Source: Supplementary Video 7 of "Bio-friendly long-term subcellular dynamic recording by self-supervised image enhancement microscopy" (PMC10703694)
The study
The authors developed a neural network that is trained on noisy fluorescence recordings without clean references, and tested it on cultured cells, Dictyostelium, worms, zebrafish and mouse brain.

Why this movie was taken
Dictyostelium is described as very sensitive to photodamage, so it was a test case for low-light imaging. Living AX2-derived cells, with no drug treatment mentioned, were filmed in two colours on a confocal microscope (×100 oil objective; 488 and 561 nm; sessions of about 30 min). The cells express tagged dajumin and cAR1; the paper says contractile vacuoles and membranes are imaged. It does not state which colour is which; green is probably dajumin (contractile vacuole) and red cAR1 (plasma membrane). Top: raw recording. Bottom: the same recording after denoising ("Enhanced"). Labels name the cell and playback speed: Cell 1 ×16 at the start, Cell 3 ×80 at the end; the clock may jump between cells. Bottom numbers appear to be frame number and seconds (about 15 frames per second). Scale bar 3 µm.

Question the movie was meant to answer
What can be seen of the membrane and contractile vacuoles over time in raw and denoised low-light recordings?

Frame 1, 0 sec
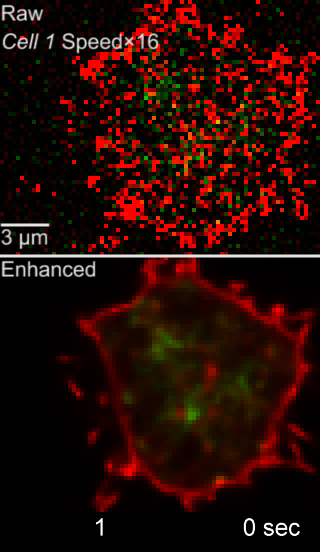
This is a Dictyostelium amoeba, a wall-less cell that takes on water by osmosis and must pump it out. In other work, its contractile vacuole system is a network of tubules and bladders. Proton pumps in the membrane help drive water in, and the bladders swell, dock at the plasma membrane, discharge through a brief pore and flatten back into the network without merging into the surface. Dajumin marks this vacuole membrane, while cAR1, the cAMP receptor used in chemotaxis, outlines the cell surface. I assign the two signals on that basis. The recording asks whether both membranes can be followed at light levels low enough to spare the cell.

The cell is now spread about 13 µm across, and cAR1 traces a continuous, angular edge with short spikes on several sides, so no single leading front dominates. The separate cAR1 pieces outside are probably filopodia or retraction fibres crossing the focal plane, though shed membrane is possible. The internal cAR1 spots may be endosomes. Dajumin lies in irregular central patches without a clear ring around a lumen, suggesting mostly collapsed or tubular vacuole membrane rather than a full bladder. The raw signal is so sparse that the finest internal detail, recovered by denoising, remains tentative.

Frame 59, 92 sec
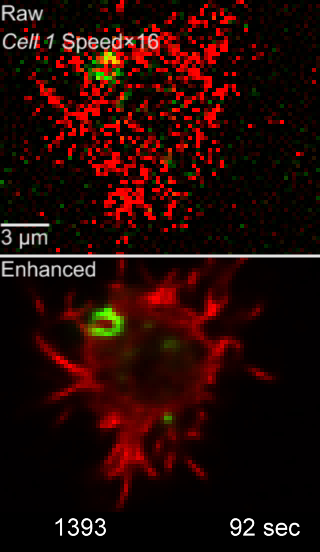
The amoeba draws in its spread margin, and contractile vacuole membrane then gathers at its edge and closes into a bladder. The cAR1-bounded body narrows from about 13 to 8 µm, mostly in the first 30 s, while long cAR1-rich processes come to radiate from it. Many are probably retraction fibres, membrane tethers left at adhesion sites as cortical actomyosin pulls the body in, though active filopodia may contribute. Their continuity with the cell supports the earlier reading of the detached pieces. A shifting focal plane could exaggerate the shrinkage, since the late cAR1 haze suggests a section grazing the surface.

Inside the body dajumin stays in faint, changing patches. A bright patch appears at the margin at 75 s, becomes a branched tubule 3–4 µm long by 83–90 s, and rounds into a ring about 2 µm across at 91–92 s, also visible raw. This fits tubules merging into a bladder that takes up water, although movement into focus is possible. A separate dajumin rod about 1–2 µm long appears on the opposite side from 80 s, perhaps another tubule of the network. Dajumin without surrounding cAR1 also flashes outside the cell at 65 and 70–74 s, probably vacuoles of neighbours, so ownership of the marginal bladder is likely but not proved. No discharge is seen yet.

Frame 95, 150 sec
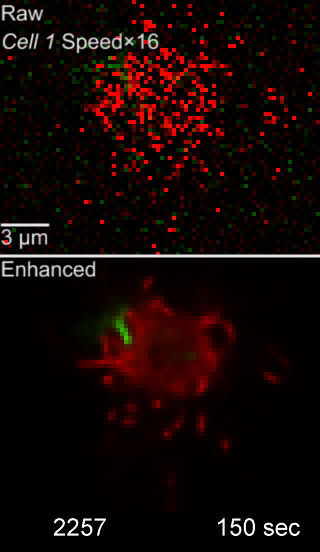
The contractile vacuole probably runs through an emptying, a tubular phase and a second bladder. The marginal dajumin ring collapses between 92 and 94 s to a patch with a short tail, then to a flat strip 2–3 µm long by 102 s. This is what discharge should leave: the bladder loses its water but keeps its membrane separate from the surface. No pore is seen, and the ring could instead have left the focal plane.

After a faint phase, a dajumin tubule extends across the body from 125 s and reaches 4–5 µm by 131 s. It joins the marginal hook by 136 s, and the two become a second bladder with a clear lumen at 144–148 s, about 2 µm across with a tapering tail, also visible raw. This fits retrieved membrane returning through tubules and refilling, about 55 s after the first ring. By 150 s only a rod under 2 µm remains, with about a sixth of the dajumin-covered area seen at 147 s. That speed suits a second discharge, but the cAR1 section narrows and dims in the same seconds, so a focal shift is at least as likely.

The cAR1-rich processes gather into a tail, then appear as separate dots by 150 s, from retraction, detachment or the same shift. A cAR1-lined loop near the vacuole may be a macropinocytic cup.

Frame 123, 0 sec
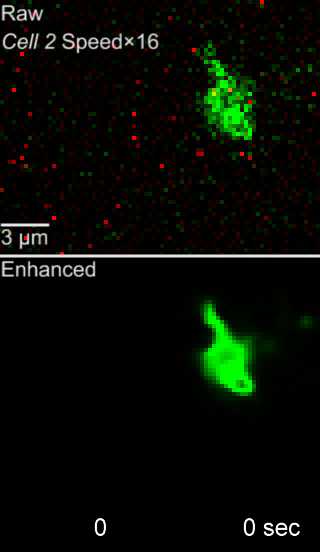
In its last 43 s, the first amoeba's cAR1-bounded section narrows from about 7 to 5 µm and its edge breaks into dots and short rods. Probably the focal plane comes to graze the cell's surface, cutting filopodia or retraction fibres crosswise; rounding up or lifting off may add to this. The marginal dajumin becomes a haze by 158 s, sharpens briefly into a streak at 161 s and is then lost, so this is better read as vacuole membrane leaving focus than as another discharge. The same drift makes a focal cause likelier for the processes and bladder that vanished just before.

A second cell now begins at time zero, so the sudden change is not a response. Its dajumin fills a compact body about 3 µm wide with a 2 µm arm, also visible raw, suggesting packed vacuole cisternae and a tubule. A tiny gap near the opposite end may be a small lumen. With almost no cAR1 signal, perhaps from low expression, the cell edge cannot be placed and docking cannot be judged.

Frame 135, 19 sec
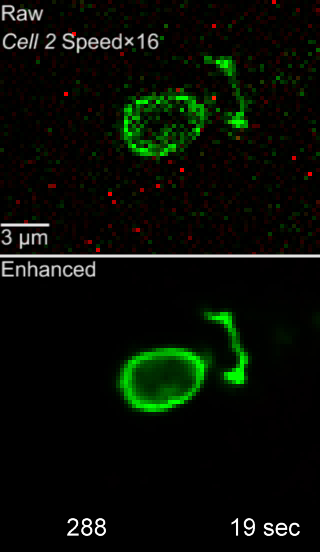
The second amoeba inflates a contractile vacuole bladder, apparently by drawing membrane from its store of collapsed vacuole. Dajumin shows only the compact store at 3 s. A bladder about 1.8 µm across appears beside it by 6 s, joined by a faint neck, and is a clear ring about 3 µm wide by 9 s. The ring then grows to roughly 5.5 × 4 µm, while the store thins into a narrow tubule with swollen ends; the raw signal shows both. This inverse change fits membrane flowing through the neck as water fills the lumen, probably driven by proton pumping. The bladder may also have partly risen into focus.

The neck is lost from view by 12 s, but the bladder keeps widening, so either a link persists out of plane or water is filling slack membrane. Faint internal dajumin late on may be membrane just above or below focus.

The earlier tiny gap vanishes and does not become this bladder, and the arm was not the start of an extending tubule. No discharge occurs.

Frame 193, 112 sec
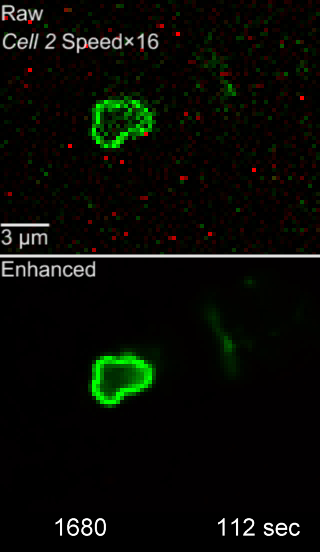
The second amoeba's bladder first fills or tilts further, then its section shrinks slowly, without a clear discharge. The dajumin ring lengthens to about 7 µm by 28–35 s, while the tubule loses its swollen ends, consistent with still more membrane feeding the bladder. Its section, about 25 µm², is large: labelled bladders of normal cells kept in water averaged a maximum of 5.7 µm² and lasted 33 s (PMC7262877). This bladder may therefore have trouble discharging, though medium, strain and pressure on the cell could also enlarge it.

Its tubule-facing end becomes a haze, probably wall sloping through the optical section, which supports the out-of-focus reading of the earlier internal signal. From 49 to 81 s the sharp ring contracts and this hazy end fades; the ring is then about 4 µm long. Such gradual loss fits drifting focus, slow water loss or membrane withdrawal better than an abrupt discharge. The tubule shortens and dims to a faint streak in the same period, which favours drift, although it may also be giving up membrane.

By 96 s the ring is angular, and by 112 s indented, even in the raw signal. The bladder is probably slack, or pressed by neighbouring organelles or cortex; without visible cAR1, docking remains unknown.

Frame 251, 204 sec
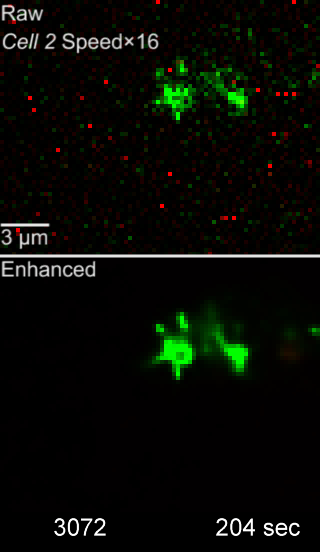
The second amoeba's bladder now crumples into a compact store and puts out short tubules, so it is probably losing water while keeping its membrane. The dajumin ring, about 4 µm long at 112 s, indents further by 128 s. Its wall thickens and the lumen fills in by 142 s, leaving a patch under 3 µm at 158 s. Up to 144 s the lumen closes while total dajumin in the section rises, as expected of membrane folding up rather than leaving focus. This strengthens the case for real deflation over the drift I favoured earlier, although a section grazing the bladder's cap could also look filled. From 144 to 189 s total dajumin halves, then partly recovers by 204 s, so the later shrinkage of the store probably includes focus drift.

The emptying takes tens of seconds, with no abrupt discharge; slow leakage or membrane withdrawal into tubules may explain it. A short tubule shows at 152 s, another about 2 µm long projects at 171–179 s and is gone by 188 s, and several stubby arms surround the patch at 204 s, suggesting brief, repeated tubulation. The neighbouring tubule rebrightens by 128 s and becomes a compact patch with a faint tail, from refocusing or gained membrane; no link is visible.

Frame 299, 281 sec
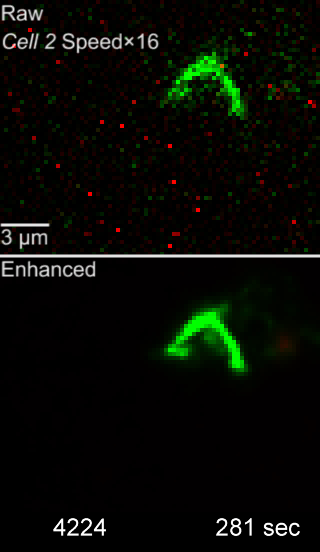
The second amoeba's contractile vacuole drains into tubular form, and its two dajumin-rich pieces come to look like one bent tubule or flattened cisterna. The crumpled store keeps its stubby arms until 230 s, loses them by 243 s and narrows into a bar by 256 s, while the neighbouring patch evens out into a straight tubule. Their ends lean together, and by 281 s they form an unbroken arch about 7 µm long, also visible raw. Dajumin haze already lay between them from 204 s, so an existing link may have come into focus; fusion of the two tubules, or simple contact below the resolution limit, is also possible. The original neck may therefore have persisted out of plane.

A thin tubule about 2.5 µm long projects from the store from 217 to 256 s, shortening then re-extending, and is gone by 268 s; not all tubulation is as brief as I suggested. No bladder refills, so membrane is being rearranged without visible water collection.

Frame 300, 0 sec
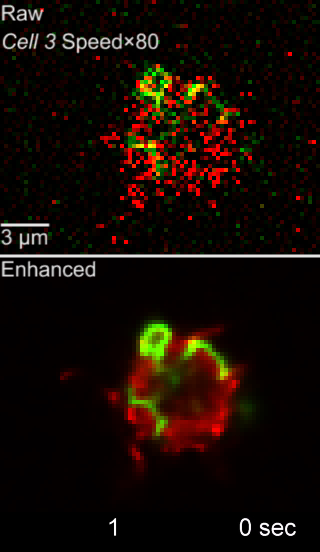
The movie moves to a third amoeba, so the arch did not turn into this pattern. This cell shows its contractile vacuole system in several forms at once. Dajumin forms a ring about 2 µm across with a small lumen, probably a bladder part-way through filling or emptying, plus a curved strip about 4 µm long and a hooked piece about 3.5 µm long, both probably tubules or flattened cisternae. All three appear in the raw signal. A faint dajumin tail runs inward from the ring to a central haze, so they may belong to one network linked out of plane.

Unlike in the second cell, cAR1 is visible here, outlining a body about 7–8 µm wide, so position can be judged. The ring bulges at the margin and the strip follows the cortex, as expected of vacuole membrane near the plasma membrane. Where the signals overlap, the membranes may simply lie closer than the microscope can resolve; docking or fusion is not shown. The cAR1 pieces outside are probably filopodia or retraction fibres.

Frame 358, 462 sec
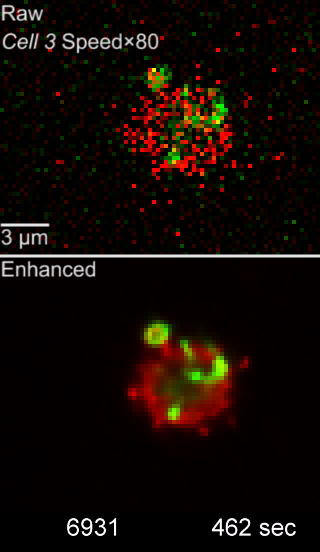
The third amoeba keeps a contractile vacuole bladder at one place on its margin while the rest of the network is continually reshaped, so membrane is probably moving between forms rather than being lost. The dajumin ring widens from about 2 to 2.3 µm by 79 s, when its lumen is clear even raw, and changes little until about 384 s. It then fades to a faint disc without a lumen, is almost lost by 438 s, and is back at the same place by 462 s, about 1.6 µm across. No bright collapsed patch marks the dim phase and the cortical dajumin stays sharp, so the bladder more probably left the focal plane than discharged and refilled. Labelled bladders of cells kept in water lasted about 33 s on average in other work (PMC7262877), so this one looks stalled, although a hidden cycle is possible.

By 151 s the cortical strip lengthens into a nearly continuous tubule of about 7 µm, and by 231 s it meets the ring, which supports one linked network. It then breaks into patches, and the hooked piece condenses to a dot, from tubule retraction or focus drift.

The cAR1-bounded body narrows to about 6.5 µm and loses most processes, probably by rounding up, though drift or light stress may contribute. The ring now protrudes beyond it, with cAR1 inside its outline perhaps marking overlying plasma membrane.

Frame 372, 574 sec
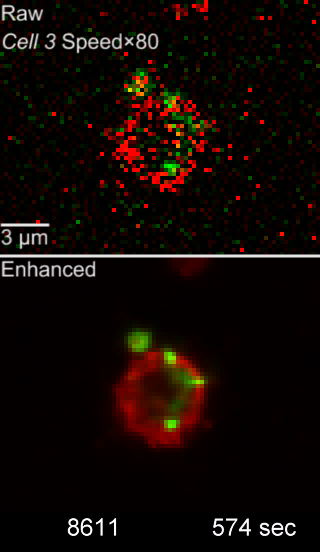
The third amoeba's marginal bladder again probably drops out of focus and returns, rather than discharging and refilling. Its dajumin ring becomes a lumen-less disc by 502 s, nearly vanishes at 534 s, then returns at the same place by 574 s as a disc about 1.5 µm wide. A discharged bladder should leave a bright collapsed patch, and none is seen. The dajumin spot on the opposite side also dims at 534 s, but the cortical strip stays sharp while the bladder is faint, so the bladder probably moves in depth partly on its own. Discharge and refilling remain possible. Such long persistence outside the main outline, with cAR1 signal inside, also allows a vesicle or bleb carrying vacuole membrane, so my bladder label is less certain.

By 558 s cAR1 forms a clearer ring around a dark interior, about 6 µm across, so the section now probably cuts deeper through a rounded body. The cortical dajumin shifts from patches to a bent strip, then to two marginal dots joined by haze, consistent with continued tubule reshaping.

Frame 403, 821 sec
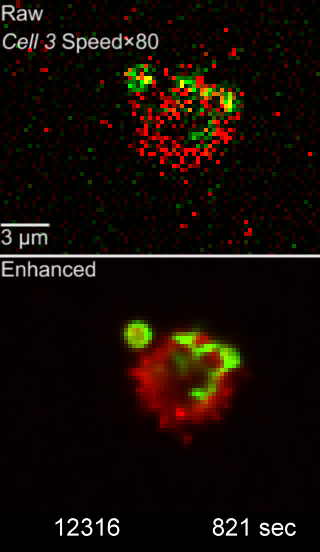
The third amoeba's contractile vacuole membrane gathers under one side of the cortex as a thick, connected tubule or flattened cisterna. Dajumin lies in a short strip with a separate internal dot at 614 s. The strip bends and lengthens, forms a continuous cortical band by 741 s, and by 821 s is an arch about 7 µm long whose end turns into the cell, also visible raw. The dot fades near the margin around 693 s. The broadening and brightening probably reflect membrane collected from elsewhere in the network, though a better-centred section may contribute. No bladder inflates from it. A faint dajumin haze lies just beyond the band from about 654 s, perhaps vacuole membrane above or below the section.

The outlying dajumin body fades by 614 s, vanishes at 654 s, is a full-width ring at 701–709 s, dims to a disc by 749 s, and is again a ring about 2 µm across by 797 s. Repeated reappearance at full width fits refocusing better than refilling. The cortical strip stays sharp throughout, so the body moves in depth independently of it. It barely moves as the cell section shifts about 1 µm late on, which favours a loosely tethered vesicle or bleb, although an out-of-plane connection remains possible.

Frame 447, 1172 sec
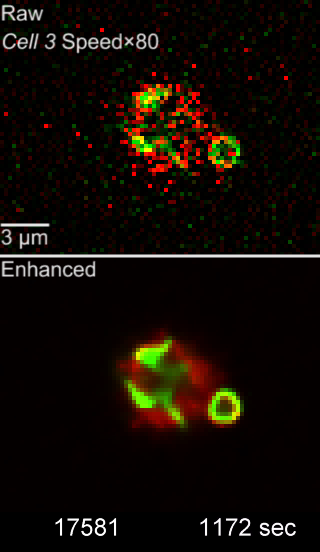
The third amoeba appears to turn as a whole, carrying its outlying vesicle and most of its contractile vacuole membrane around together. The vesicle travels roughly 220° around the body by about 1110 s, quickest at 837–861 s when it covers some 80°, then slips back about 15° by 1172 s. The dajumin network turns the same way by about 130–150°, then also back, so its lag probably reflects reshaping or tilt. This shared motion suggests a rounded, weakly attached cell rolling or pivoting; the vesicle migrating alone explains it less well.

The vesicle dims to a smaller disc at about 949–957 s, then regains a clear ring about 2.2 µm wide that it keeps from 1044 s; no bright collapsed membrane marks a discharge. In raw data, cAR1 on its rim is at least as strong as on the bare cortex, whereas dajumin tubules deep in the body show no cAR1 above their surroundings. That fits a bleb with vacuole membrane beneath plasma membrane, although a detached vesicle stuck to the cell remains possible. The co-rotation suggests firmer attachment than the loose tether I proposed.

A round dajumin knob projects on a stalk from 853 s and narrows between 941 and 996 s, perhaps a small bladder emptying, but no pore is resolved and rotation out of focus could explain it. The dajumin branches by 1052 s and ends as separate patches linked by haze.

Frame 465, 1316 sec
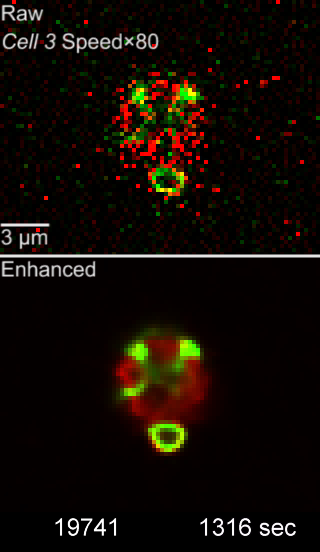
The third amoeba turns back the other way, and because its contractile vacuole membrane turns with the outlying vesicle, rolling or pivoting of a rounded, weakly attached cell remains the best explanation. After little movement until about 1228 s, the vesicle travels about 65° around the body, retracing part of its earlier path. Three cortical dajumin patches shift the same way by roughly 60–70°, while the cAR1-bounded section becomes rounder. The patches' similar spacing suggests they are carried more than rebuilt. The reversal argues against steady one-way migration and fits passive rocking, for instance as attachments or currents change, though the movie does not show what drives it.

The vesicle shrinks to a faint dajumin spot at 1292 s, then is a ring again by 1308 s, about 2.3 × 1.8 µm at the end. With no bright collapsed membrane left behind, a tilt out of focus fits better than discharge and refilling, although this interval could hide a rapid cycle. Its flattened outline suggests slack or pressure against the body.

Between about 1276 and 1300 s two patches join into a cortical arch, visible raw, then look separate with haze between them. This supports a link lying partly out of plane, though brief tubule fusion is possible.

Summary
In other work, the Dictyostelium contractile vacuole collects osmotic water in bladders, expels it through a brief pore and recycles the membrane as tubules. I take dajumin as marking this membrane and cAR1 the cell surface.

The first amoeba drew in its margin from about 13 to 8 µm, mostly within 30 s, leaving cAR1-rich processes. Marginal dajumin tubules rounded into a bladder at 92 s that collapsed within about 2 s, then reformed a second bladder at 144–148 s that was gone by 150 s. These are the best candidates for discharge, the second confounded by a focal shift; no pore was seen.

The second amoeba inflated a bladder beside a compact membrane store between 3 and 19 s, and its section lengthened to about 7 µm by 35 s. It shrank from 49 s, crumpled by 158 s, put out short tubules and ended at 281 s in a 7 µm arch.

The third amoeba reshaped cortical tubules for 1316 s beside a persistent dajumin vesicle that repeatedly left and re-entered focus. From 821 s the cell probably rolled one way, then partly back, carrying both around.

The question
The movie answers this partly. Denoising makes cell outlines and vacuole forms followable over minutes: the first cell's cAR1 edge (0 sec) and two bladders (92 and 147 s), the second cell's bladder filling (3–19 s), crumpling (128–158 s) and arch (281 s), and the third cell's tubules and vesicle ring (0–1316 s). Raw data confirm the large, bright dajumin structures, but leave the first cell's edge ragged and its internal detail uncertain, so faint links seen only after denoising stay tentative. Discharge and docking are not established: no pore is resolved, the second cell shows almost no cAR1, and one optical section cannot separate emptying from focus drift. Without an unfilmed control, freedom from photodamage is untested.

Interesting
1. The second amoeba's bladder reached about 25 µm² and crumpled over about 100 s instead of discharging abruptly, whereas labelled bladders of normal cells in water averaged 5.7 µm² at most and lasted 33 s (PMC7262877). Water may leak out, or membrane may withdraw into tubules. I am moderately confident of real deflation until about 144 s, when total dajumin was rising as the lumen closed; later shrinkage probably includes drift. Fast volumetric imaging with a fluid-phase dye in the lumen, under altered osmolarity, would measure lumen volume.

2. The third amoeba kept a dajumin vesicle outside its main outline for over 20 minutes, with cAR1 on its rim at least as strong as on bare cortex. It may be a bleb carrying vacuole membrane, a stalled bladder or a shed vesicle. I am confident it persists, unsure what it is. Photobleaching recovery would test continuity with the network, and electron microscopy would count its membranes.

3. That vesicle turned about 220° around the body by 1110 s with the network following by 130–150°, and both then turned back, some 65° of it after 1228 s. A rounded, poorly attached cell probably rolled or rocked; I am moderately confident. Light stress might cause the rounding. Volumetric tracking with adhesion imaging, at several light doses and in unilluminated neighbours, would test both.

